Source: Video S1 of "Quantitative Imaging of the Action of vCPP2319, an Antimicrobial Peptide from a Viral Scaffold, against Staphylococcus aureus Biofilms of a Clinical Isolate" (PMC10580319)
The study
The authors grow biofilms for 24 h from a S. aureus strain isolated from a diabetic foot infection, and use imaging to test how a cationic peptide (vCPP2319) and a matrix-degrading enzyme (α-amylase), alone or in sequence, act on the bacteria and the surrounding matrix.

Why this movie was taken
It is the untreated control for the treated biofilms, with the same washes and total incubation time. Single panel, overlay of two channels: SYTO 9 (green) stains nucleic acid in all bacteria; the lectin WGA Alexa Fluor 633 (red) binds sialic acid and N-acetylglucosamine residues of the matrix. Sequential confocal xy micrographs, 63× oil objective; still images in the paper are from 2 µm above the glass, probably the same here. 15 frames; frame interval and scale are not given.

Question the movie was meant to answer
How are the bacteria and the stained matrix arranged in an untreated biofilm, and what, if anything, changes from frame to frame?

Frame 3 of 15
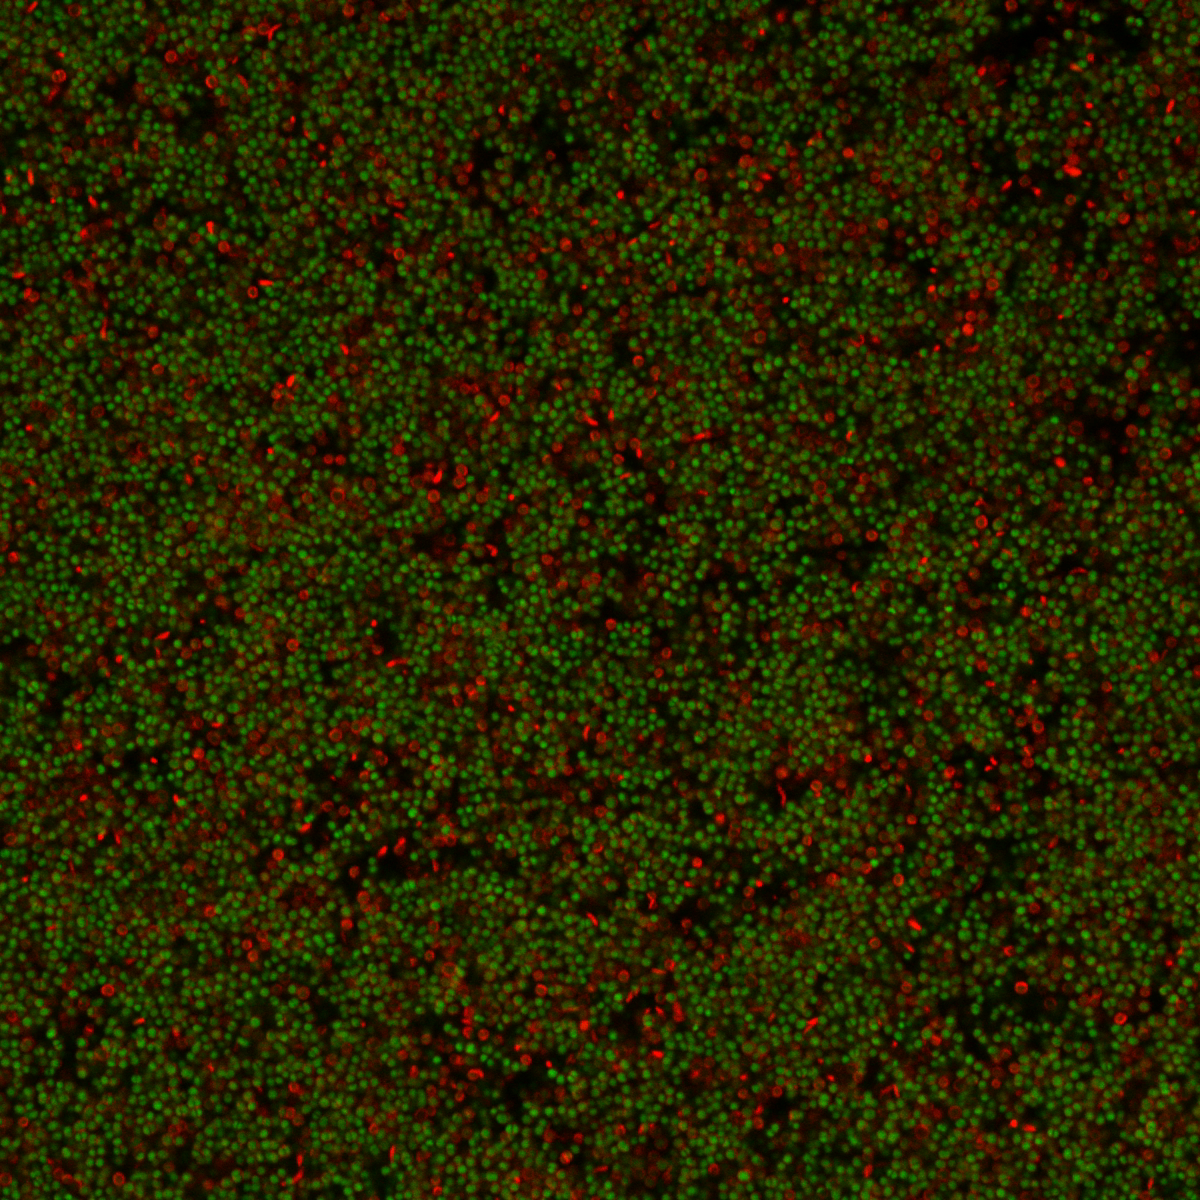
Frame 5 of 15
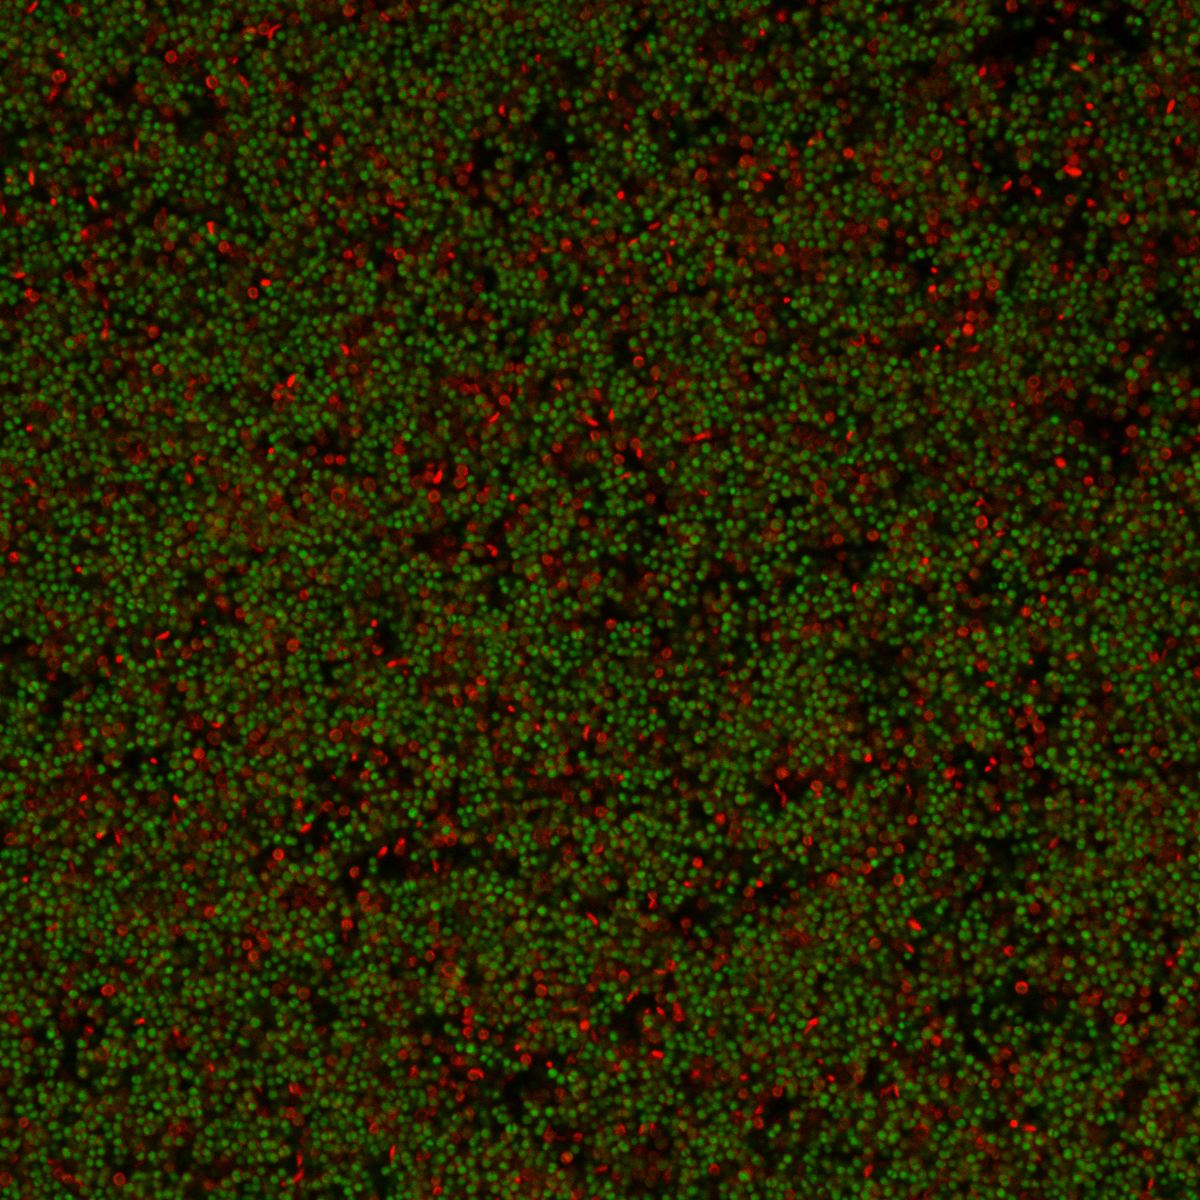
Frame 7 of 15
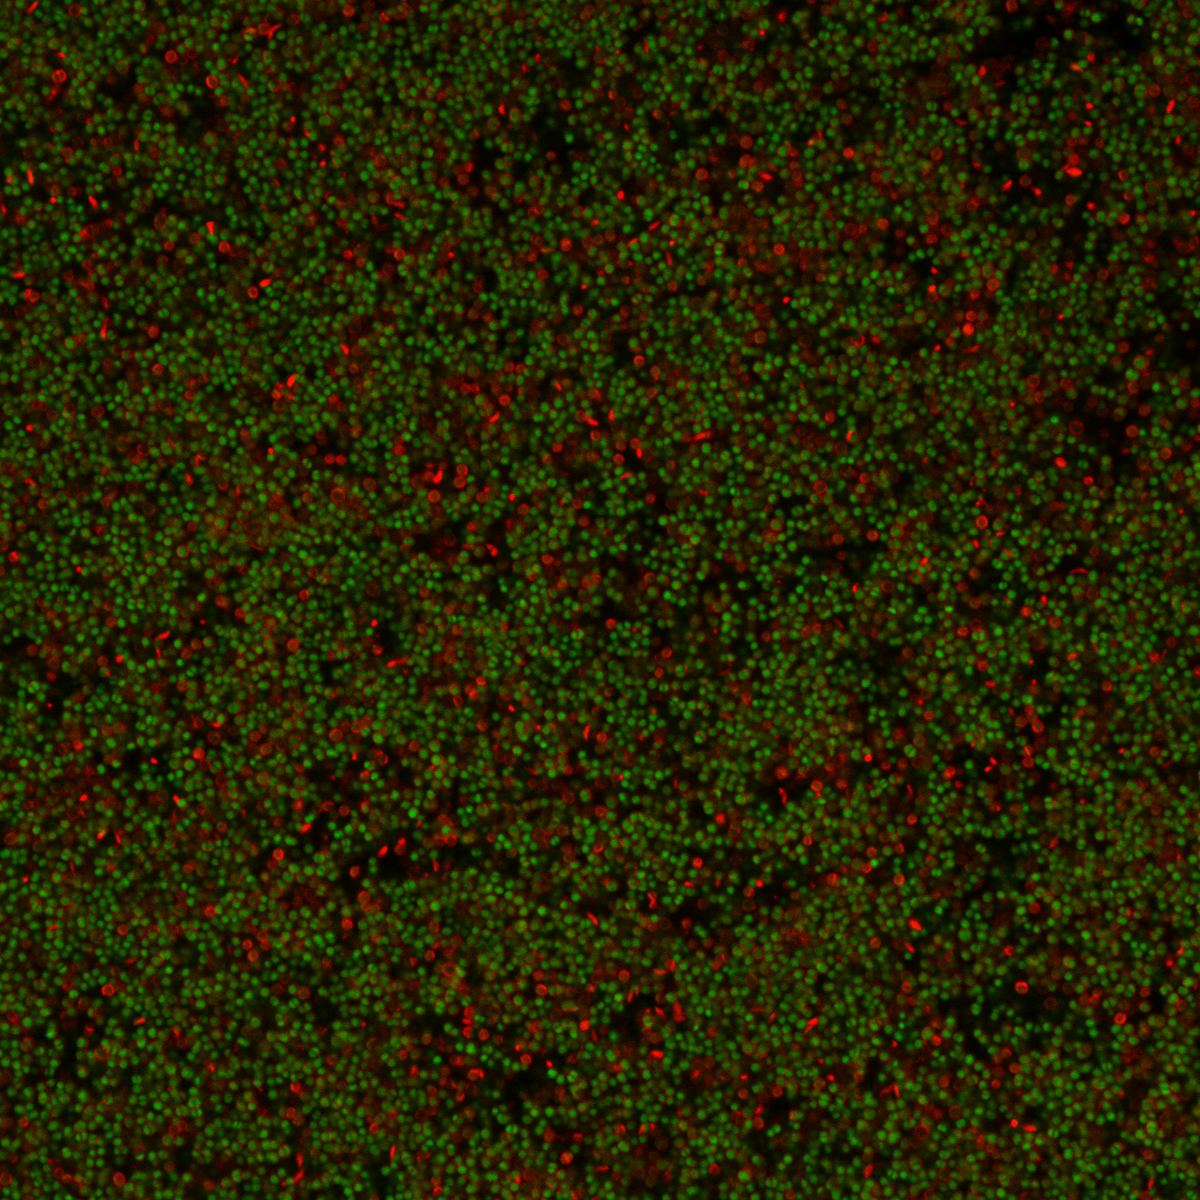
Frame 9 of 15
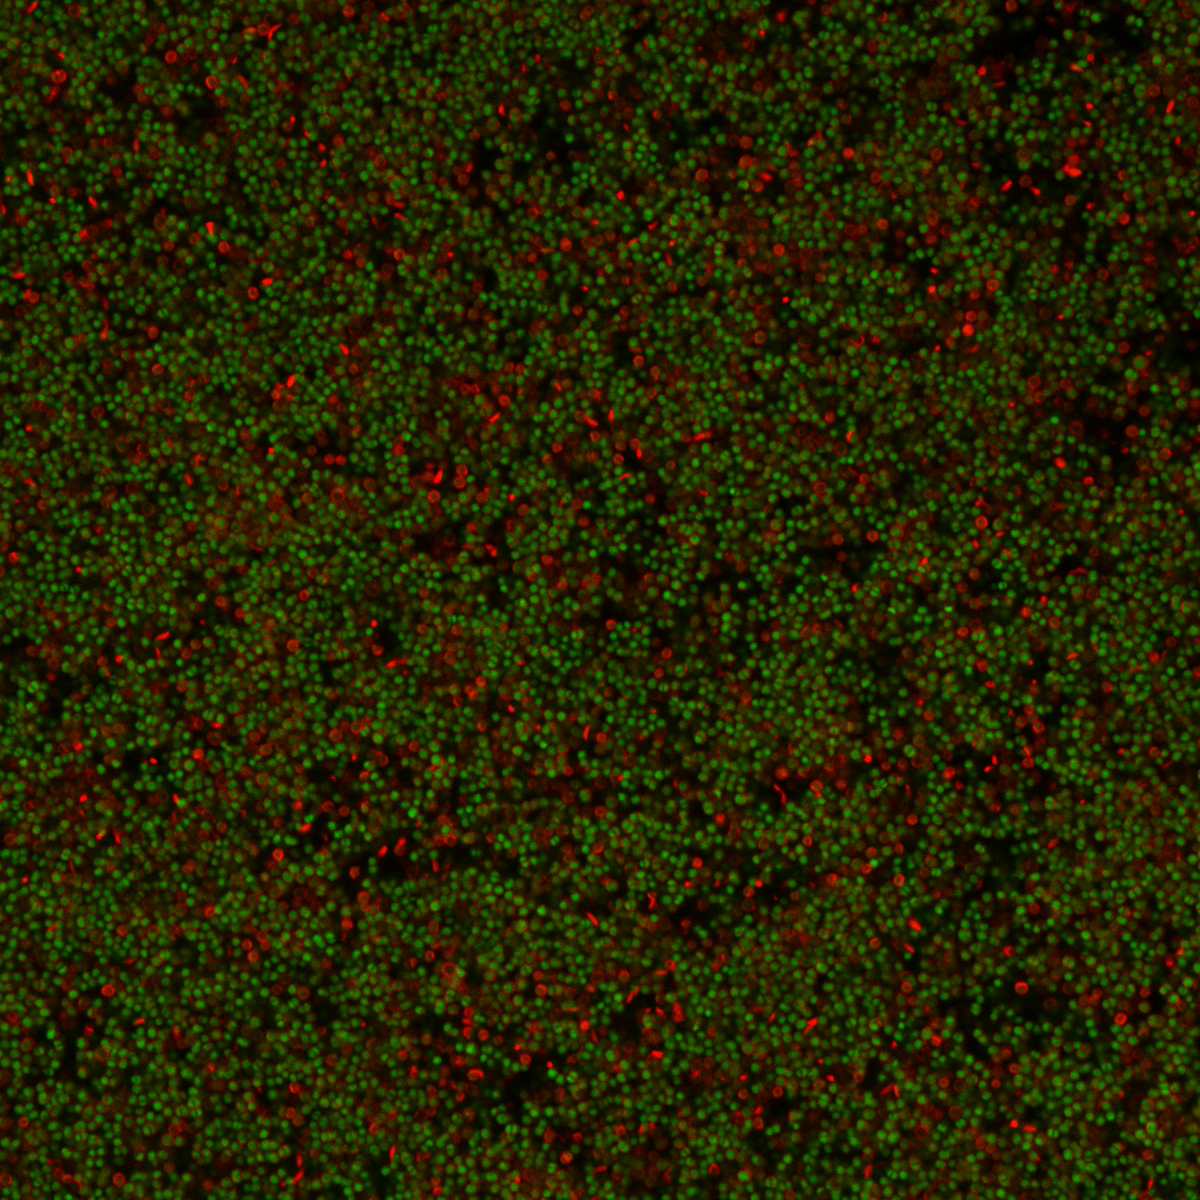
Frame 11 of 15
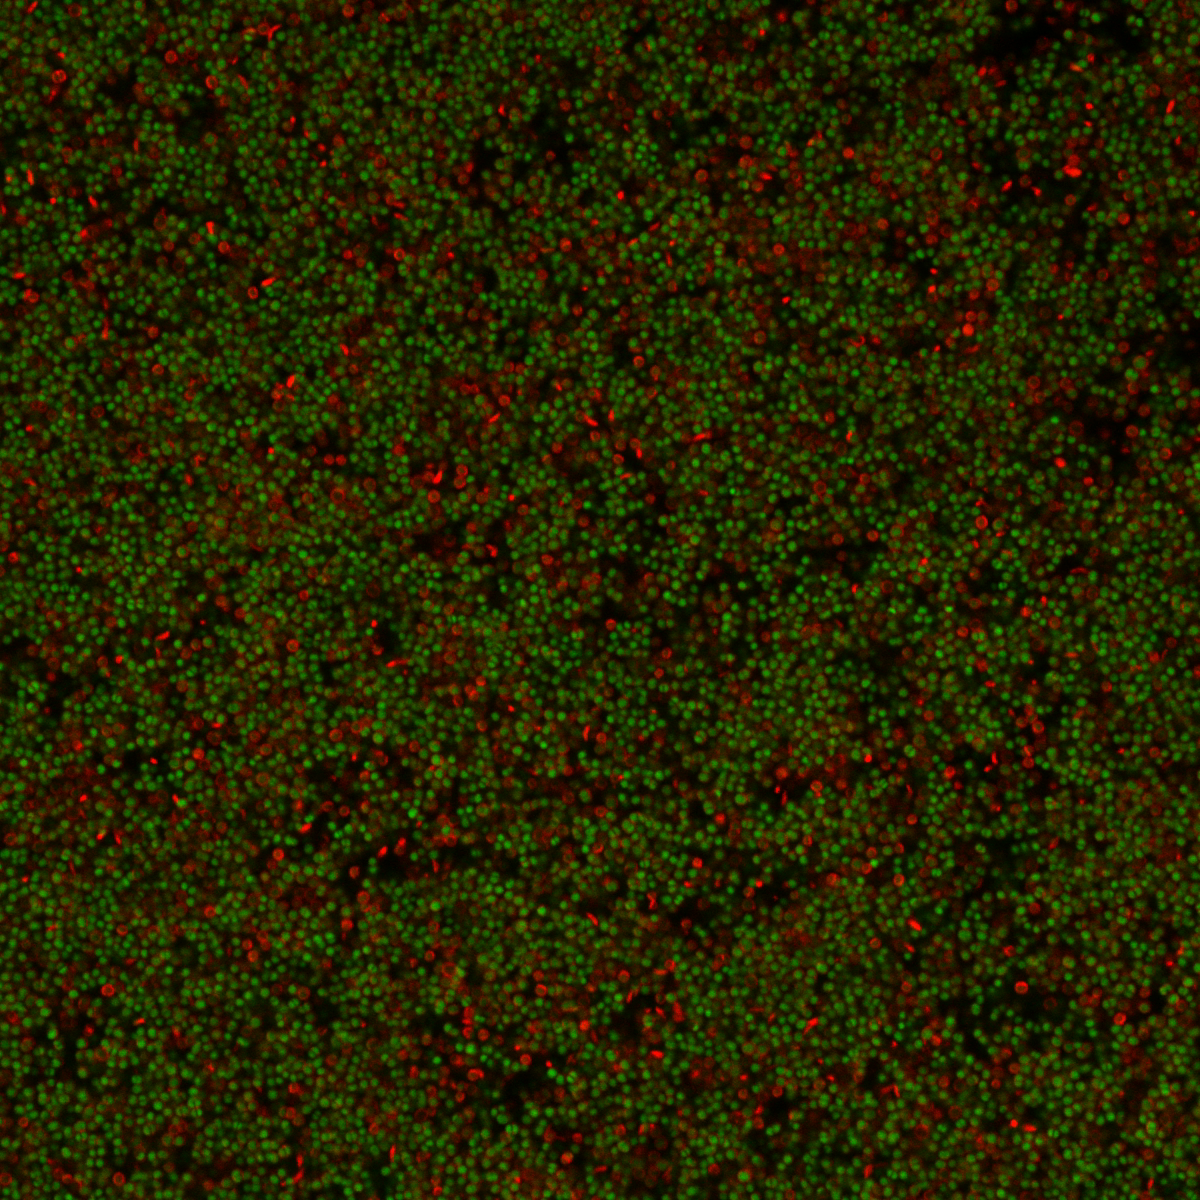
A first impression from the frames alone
Untreated cocci lose SYTO 9 one by one, irreversibly, and more of them do so as the movie goes on. My notes count cells (of about 3,500) below the one-third-loss threshold as 1, 5, 14, about 20, 33 and 52 at frames 5, 7, 9, 11, 13 and 15. The increments (4, 9, about 6, 13, 19) tend to grow and none of the cells recovers. The typical cell lost only about 1%, so uniform bleaching does not explain it. A constant rate of failure would give roughly equal increments after an initial lag. A rising one suggests accumulated harm, such as light dose, dye load or starvation after washing, although slow fading towards a fixed threshold can also produce a lag. This is the background against which any peptide effect must be read. Leakage or lysis is inference. The growth of the count is measured, but the numbers are small.

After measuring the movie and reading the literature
Single untreated biofilm bacteria lose DNA-dye signal
In one untreated Staphylococcus aureus biofilm field, 100 of 5,705 bacteria lost a third or more of their DNA-dye signal during 15 scans while staying in place, almost none recovering; the deep losses did not become more frequent with time, and the movie cannot show their cause.

What this movie cannot test comes first: whether scanning causes the losses, whether the cells die, and whether anything leaks. That needs an unscanned field at equal elapsed time, an impermeant dye, and known intervals.

The movie follows one plane of an untreated S. aureus biofilm through 15 scans. Nearly all cocci hold their SYTO 9 signal; the median cell ends at 0.986 of its start. Scattered among them, 100 of 5,705 lose more than a third and 338 more than a fifth. Of 131 cells that ever crossed the one-third line, 8 regain a tenth and 1 ends above 0.8.

Played backwards, cells moving through the focal plane should look alike. Instead 100 vanish and 3 appear; in S2, whose frames do not match, the test gives 531 and 519. Injected losses are recovered in 57 of 60. Drift is at most 0.3 pixel. In the 32 faders with a clear WGA ring none loses half of it. The cells stay in place and lose signal from inside.

The time course is mixed. With a penalty for extra parameters, a delayed onset is strongly preferred in 53 of 100 faders, but 30 fit a steady or exponential decline better. Uniform bleaching is excluded; bleaching that differs between cells is not.

The claim that losses speed up holds only in part. In re-baselined seven-frame windows, losses over a third stay flat at 15, 14, 12, 15, 19, so at the first reader's own threshold the growing increments are mostly lag. Losses over a fifth do rise, 45 to 85, and are not noise, since reversed counts are 1 to 3. S3 shows no such trend apart from a higher last window.

One-way loss also occurs in the peptide-treated field (210 of 4,248) and in the first eight frames of the sequentially treated one (15 of 2,207). It is thus not special to untreated cells, and one field each with unknown intervals allows no claim about a peptide effect.

Light acting on dye-loaded, washed cells is my first choice, at under even odds; spontaneous death and uneven bleaching remain. SYTO 9 is known to fade in bulk, faster in dead S. aureus, and fluorescence loss is an accepted damage read-out in biofilms. The paper does not report the losses in the text, Figs 4, 5 or S4. What is left as new is the single-cell pattern: a background to check before end-point SYTO 9 images are compared.

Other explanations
1. Focus drift or movement in z. For: green sharpness softens 31.7 to 29.8; some >20% calls reverse (50). Against: 100 v 3 reversal, WGA rings kept. 5% as main cause.
2. Bleaching that differs between cells. For: SYTO 9 bleaches, faster in dead S. aureus; 30 of 100 faders fit exponential or linear decline best. Against: typical cell loses about 1.5%; 53 of 100 have a strongly preferred delayed onset. 25%.
3. Spontaneous death or autolysis of washed, starved cells. For: lysis and DNA release known in S. aureus biofilms (abstracts). Against: nothing decisive; untestable without an unscanned field. 25%.
4. Compression, splicing or registration. Against: drift at most 0.3 px, consecutive green correlation 0.98. <2%.
5. The growing count is a threshold-lag effect. For: >33% losses flat in re-baselined windows (15,14,12,15,19); sharp >25%-in-3-frames events flat; S3 flat. Against: >20% losses rise 45 to 85, halves 75 then 129, sharp >20% events 45 then 74. Likely for deep losses (75%), not for shallow ones.
6. Spread between neighbours. Weak pair excess within 14 px (5 v 1.9 expected, p 0.04), not in S3.

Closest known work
Nearest: PMC4337318 (opened): SYTO 9 on S. aureus; bulk signal falls 4-8% per 5 min, faster in dead than live; live and dead equally bright. Same dye and species. New here: only that the loss in a biofilm is concentrated in scattered single cells, half with delayed onset.
- PMC3433435 (opened): time-lapse confocal biofilm, fluorescence loss read as membrane damage; water control loses <1% in 10 min. Differs: Chemchrome V6, Bacillus, averaged signal.
- PMC12284284 (opened): S. aureus biofilm, uneven SYTO 9 and replacement by PI in the same cells; ethanol-treated, no loss over scans described in passages read.
- PMC7494787 (opened): SYTO 9 staining by species, bulk.
- PMC4243816 (opened): SYTO 9 inhibits growth, a reason to avoid it live.
- PMC7251032 (opened): SYTO 9/PI biofilm time series, bulk volume.
- PMC5380435, PMC2688759 (abstracts only): S. aureus lysis and DNA release.
Passages were read, not every paper in full.

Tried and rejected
- General acceleration: not for >33% losses (15,14,12,15,19), nor in S3; survives only for shallow losses in S1.
- 'Abrupt' as a description of all faders: only 22 of 100 are strongly delayed and fall within 5 frames.
- Predictors in S1: brightness, width, ring radius, crowding null; red slightly higher (39.8 v 37.0, p 0.03 uncorrected), opposite sign in S3, where brightness (p 0.003) and ring radius (p 0.005) also differ. No shared predictor.
- Halo or pre-drop flash: none in 33 events.
- Spread between neighbours: weak, S1 only.
- S4 late frames discarded: focus shift gives 276 sharp drops at one frame and 278 rises in all. S2 discarded: frames do not match.
- Limits: compressed 8-bit video, one field per condition, interval unknown.

